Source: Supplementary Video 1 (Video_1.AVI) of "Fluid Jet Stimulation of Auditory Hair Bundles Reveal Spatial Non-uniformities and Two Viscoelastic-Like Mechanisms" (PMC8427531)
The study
The authors stimulate the hair bundles of cochlear hair cells with a fluid jet, which pushes fluid out of a pipette tip by a piezoelectric disk, and use high-speed imaging to measure how the bundle moves. Tissue is the organ of Corti dissected from postnatal day 6-9 Sprague-Dawley rats, with the tectorial membrane removed.

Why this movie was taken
It shows the outer hair cell of Figure 1 during the largest stimulus, a step of force (steps for such recordings last 50 ms). It is a single greyscale transmitted-light view (525 nm LED, 100x water-immersion objective), with no fluorescent marker. The outer hair cell bundle is V-shaped. Nothing is labelled in the frames; the square-ended, dark-edged object at the bottom is probably the jet pipette. Videos were taken at 10,000 frames per second and are played at 50; only about half of the file's frames are distinct. No clock or scale bar.

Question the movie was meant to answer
How does the hair bundle move, across its extent and over time, when stimulated with a fluid jet?

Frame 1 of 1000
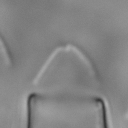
An outer hair cell turns sound-driven shear into current with its hair bundle, the V of stereocilia seen here from above as a refractile line. Stereocilia are stiff, actin-filled rods that pivot at tapered bases, and they stand in rows of graded height. Tip links run from each shorter stereocilium to a taller neighbour. Deflection toward the tallest row, on the convex side of the V, tenses these links and opens the mechanotransduction channels, while the opposite deflection slackens them. In the living cochlea the tectorial membrane holds the tallest outer hair cell stereocilia and helps move them together. With it removed, links between stereocilia and the viscous fluid between them must couple the bundle (PMC5472565), so the jet tests whether the vertex and both arms move as one, and whether they hold position or creep during a constant force.

The bundle is probably at rest, though one frame cannot prove it. Its arms form a nearly continuous V, with a small step near the vertex. This is probably the notch that gives many outer hair cell bundles a W shape, thought to mark the site of the kinocilium (PMC8657763), though a kinocilium could still be there at this age. The far part of one arm fades, probably through tilt or focus. The presumed pipette faces the open side and is about as wide as the bundle, so outflow should push toward the tall row, the excitatory direction. Part of a neighbouring bundle lies at the edge.

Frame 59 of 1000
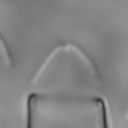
The outer hair cell's bundle has begun to deflect toward its convex, tall-row side, probably the onset of the force step. It held still for most of the interval, supporting the earlier reading of rest, then shifted by the last frame while the pipette stayed put. If about half the file's frames are distinct, the shift took roughly half a millisecond or less.

The vertex moves slightly away from the jet, and both arms shift outward. The free end of the better-focused arm also appears to move sideways, hinting that the arms splay rather than simply translate; dimming of the other arm makes that comparison less certain. Stereocilia are probably pivoting at their bases as fluid drag outweighs pivot and tip-link stiffness. This direction should tense tip links and favour channel opening, although current is not measured here. The V stays connected with its step intact, so links between stereocilia appear to hold it together. Whether this is the full deflection cannot yet be judged.

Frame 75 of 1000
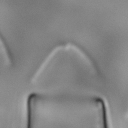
The outer hair cell's bundle is still being driven toward its tall-row side, so the shift at frame 59 was the start of the deflection, not its full extent. Counting file frames at the recording rate, about 1.6 ms have passed, and the displacement of every part has nearly doubled. Most of that gain came in the first millisecond and the motion is already slowing. The rise could reflect the jet's own pressure rise as well as viscous drag on the stereocilia; the tip displacement alone cannot separate them.

The bundle is not moving as one rigid plate. The vertex advances straight away from the jet, by roughly 1.6% of the bundle's width so far. The better-focused arm moves outward nearly twice as far, and the other arm moves outward on its own side by about as much as the vertex advances, so the V widens. Stereocilia along each arm are probably pivoting partly away from the bundle's midline, either because the flow spreads around the V or because links couple the arms imperfectly. The arms also blur more than the vertex, as expected if tilting tips leave focus. The line remains unbroken and the step near the vertex persists, so the splay is small. Tip-link tension is probably rising further.

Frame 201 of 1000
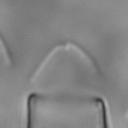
The outer hair cell's bundle has passed from its fast deflection into a clear, slower creep in the same direction. Over about 12.6 ms at the recording rate, its displacement grows by roughly another third. The vertex creeps as well as the arms: each part gains about 30 to 40% of what it had already moved, so the V widens a little more while keeping much the same pattern of motion. The pipette and the neighbouring bundle hold still, so this is not tissue or stage drift.

The early rise probably reflects the bundle reaching a rough balance between fluid drag and the stiffness of pivots and links. The creep suggests viscoelastic elements still yielding, perhaps in the pivots or links, or a fall in tip-link tension as transduction adapts. In rat cochlear hair cells pushed by a fluid jet, such creep was strongly reduced when the tip links were broken (PMC6464607). A slow rise in jet force could look the same, and would also scale the whole bundle together. The line remains continuous, so the stereocilia still appear linked despite their unequal movement.

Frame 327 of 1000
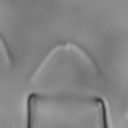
The outer hair cell's bundle is still creeping toward its tall-row side, but much more slowly, under what is probably the steady part of the force step. Over about another 12.6 ms at the recording rate, the vertex and both arms each gain only some 6 to 8% more displacement, less than a quarter of the growth in the previous, equally long interval. The shift is too small to see between neighbouring frames but clear when many are averaged, and the neighbouring bundle does not share it.

Force and restoring stiffness are therefore approaching balance, with the pivots and the links between stereocilia resisting the drag. A creep that decays this way fits a viscoelastic element that has mostly yielded, or tip-link tension settling as transduction adapts, but a jet force nearing its plateau would look the same. The splay persists and grows only in step with the vertex, so the arms' larger movement is not just a transient of the onset, and the coupling between stereocilia shows no sign of progressively failing. Recovery after the force ends should show whether the yielding is reversible.

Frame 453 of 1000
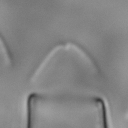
The outer hair cell's bundle keeps its deflected, splayed position and has almost stopped creeping. Over roughly another 12.6 ms at the recording rate, the vertex and both arms add only about 2 to 5% to their displacement, again in the same direction, and the step near the vertex moves with them.

By now the bundle has probably been under force for about 40 ms without sliding back toward rest at any point. Drag and the restoring stiffness of pivots and links are therefore close to balance, and the yielding that remains is small. The creep has decayed over roughly ten to fifteen milliseconds after a fast phase of well under a millisecond, so at least two processes of different speed shape the motion, though the jet's own rise may set part of either. Near-stillness does not show that the molecules are idle: in other recordings, much of the transduction current adapts within milliseconds to tens of milliseconds, and channels could be closing here with little visible motion.

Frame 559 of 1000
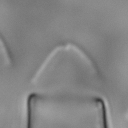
The outer hair cell's bundle has started to recoil, probably because the jet force is ending. It holds its deflected shape through most of the interval, with any further creep no more than a few percent. Then within the last two to four file frames the vertex slips back toward the pipette and both arms draw inward, narrowing the V, while the pipette and the neighbouring bundle stay put. Every part has already lost about 35 to 45% of its deflection.

As drag falls, the bent pivots and stretched links between stereocilia probably release stored elastic energy and pull the bundle back, which should lower tip-link tension and favour channel closure. The arms close as the vertex retreats, so the splay is at least partly reversible, and the line and its step stay intact. Whether the bundle returns fully, undershoots or creeps home is not yet visible.

Onset and recoil lie about 500 file frames apart, as a 50 ms step recorded at 10,000 frames per second would, so each file frame stands for about 0.1 ms and the recoil so far has taken some 0.4 ms or less.

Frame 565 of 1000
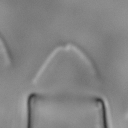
The outer hair cell's bundle is still recoiling. Over roughly 0.6 ms, the better-focused arm and its free end draw farther toward the bundle's midline, the dimmer arm moves in to meet it, and the vertex retreats toward the pipette. The arms cover more distance, but each part loses about the same share, nearly a quarter of its full deflection, leaving about a third. The return is already slowing, having lost more than this in the 0.4 ms before.

The recoil thus retraces the onset: the splay closes in proportion as the vertex comes back. This supports the earlier reading that the splay is largely elastic, with pivots and the links between stereocilia probably pulling the arms back together as drag falls. Tip-link tension should be dropping, which would favour channel closure. The pace may be set by the jet's pressure decay, by fluid damping, or by both. The line and its step persist, so coupling appears intact. The bundle is still moving, so any slow creep or undershoot cannot yet be judged.

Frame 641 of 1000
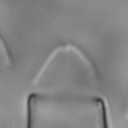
The outer hair cell's bundle has finished its fast recoil and is settling more slowly toward rest. Over about 7.6 ms, the vertex and both arms fall from about a third of their full deflection to under a tenth, decelerating as they go, and none overshoots its starting position. The neighbouring bundle stays still, so the movement belongs to the stimulated bundle rather than to the tissue.

The slow tail probably mirrors the creep during the force: a viscoelastic element in the pivots or links that yielded under load would recover after the main elastic rebound, while adaptation motors could be restoring tip-link tension. A slow decay of jet pressure would look similar. Because vertex and arms settle together, one process shared across the bundle is more likely than a local slackening of links in the arms.

The arms also regain the sharpness they lost under force, as expected if their tips return to the resting height. The stereocilia remain a continuous V with the step intact, so the large stimulus caused no visible separation of the bundle. A small outward offset remains, so the return is not yet complete.

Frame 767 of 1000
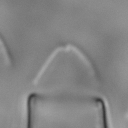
The outer hair cell's bundle is nearly back in balance without the jet. Over about 12.6 ms, the vertex, both arms and the step near the vertex ease only a little closer to their starting places, from under a tenth of the full deflection to about 5%. The movement is too small to see between neighbouring frames but clear on averaging, and the neighbouring bundle does not share it.

With drag probably gone or nearly so, the pivots and links between stereocilia set the bundle's position. The fading tail fits a viscoelastic element that has largely recovered, though a jet pressure that has almost finished decaying would look the same. There is still no undershoot, so nothing in the motion suggests that the long push left the tip links pulling the bundle past its resting point. Tip links probably carry near-resting tension again, and adaptation could still be resetting that tension without visible motion. The persistent, continuous V shows no late separation of the stereocilia.

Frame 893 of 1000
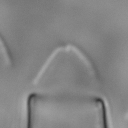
The outer hair cell's bundle is essentially at rest. Over about another 12.6 ms, the vertex, both visible arms and the better-focused arm's free end stay within frame-to-frame variation, and averaging shows at most the last 4% or so of the deflection easing away. The vertex and dimmer arm are within about 1 to 2% of their starting places, while the better-focused arm lies some 4 to 5% outward. The neighbouring bundle is also still, which argues against tissue drift.

By now, roughly 33 ms after the recoil began, most yielding in the pivots or links has recovered. The slow phases therefore lasted tens of milliseconds after each force change, much longer than the submillisecond jumps, consistent with a viscoelastic or adaptation process, or with the jet's own settling. Stillness says nothing about whether the channels have regained their resting open probability, which would need a current recording.

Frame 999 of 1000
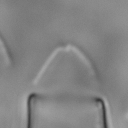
The outer hair cell's bundle stays at rest to the end of the movie, about 44 ms after the recoil began. Over the last 10.6 ms or so, the vertex, its step, both arms and the neighbouring bundle show almost no movement, so pivots and links between stereocilia still hold a stable, connected V. The better-focused arm remains about 3 to 4% of its deflection short of its starting place and the rest is within a few percent, so recovery is nearly but not quite complete.

Across the whole step, the bundle moved as a linked but not rigid structure: the vertex advanced, the arms swung outward, the better-focused one farthest, and all parts then crept on ever more slowly through the force before recoiling with a slow tail. Vertex and arms kept nearly the same time course and differed mainly in size. Imperfect coupling may contribute, but flow spreading around the V could also produce the splay, and the pipette lies slightly closer to the arm that moved more.

The arms' larger movement need not mean larger changes in tip-link tension, because tip links lie along the bundle's axis of mechanosensitivity (PMC3337639) and part of the splay is across it. Unequal motion could still make channels open unevenly, which this movie cannot test.

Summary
An outer hair cell detects force with linked, actin-stiff stereocilia that pivot at their bases. Deflection toward the tallest row tenses tip links and favours channel opening; here the presumed jet pushes from the V's open side, so probably in that direction. Onset and recoil lie 500 file frames apart, so a 50 ms step makes each file frame about 0.1 ms.

The bundle rested until about 5.6 ms (just before frame 59), then reached about two thirds of its final deflection within 2 ms (frame 75). The vertex advanced straight away from the jet while both arms spread outward. Every part then crept on in the same direction: about 90% of the final deflection by 20 ms (frame 201), 96% by 33 ms (frame 327) and nearly all by 45 ms (frame 453). Recoil began near 56 ms (frame 559), as stored elastic energy in pivots and links probably drove the bundle back. About a third of the deflection remained at frame 565, under a tenth at 64 ms (frame 641) and about 5% at 77 ms (frame 767). By 100 ms the bundle was still and within a few percent of its starting place, without undershoot.

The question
The bundle moves as a connected structure, but not as a rigid plate. At the end of the step the vertex has shifted by about 2% of the bundle's width, the better-focused arm by 3 to 4.5% and the other arm by 2 to 3%, measured across each arm. The V widens by about 5%. In time, a fast rise of well under a millisecond is followed by a creep that decays over roughly 10 to 15 ms and supplies about a third of the deflection (frames 75 to 453), then a fast recoil with a slow tail (frames 559 to 767). The vertex and arms share nearly the same time course and differ mainly in size.

The movie answers the question partly. Splay, creep and their reversal are clear. The far end of one arm is poorly seen, and the jet's force profile is unknown. One cell at one force cannot show generality.

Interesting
The arms lose about a quarter to 40% of their contrast under force and regain it after recoil, while the vertex changes by less than a tenth. Stereocilia may tilt, lowering their tips out of focus, or rows may separate unevenly. The change is clear, its cause uncertain. Imaging at several focal depths during the step would distinguish these.

The creep could come from viscoelastic yielding in pivots or links, adaptation, or slow jet pressure. In rat cochlear hair cells, breaking tip links strongly reduced such creep (PMC6464607), but an inner hair cell in this study's other movie drifts with a similar time course, which would also fit a slow jet. Measuring the jet's force with a calibrated flexible fibre, then repeating with transduction channels blocked and with tip links cut by BAPTA, would help.

The small step near the vertex is probably the notch left at the kinocilium's site (PMC8657763). The bundle advances equally on both sides of it, so it is not a visible weak point in coupling. Electron microscopy or acetylated-tubulin staining of the same cell would show whether a kinocilium remains.

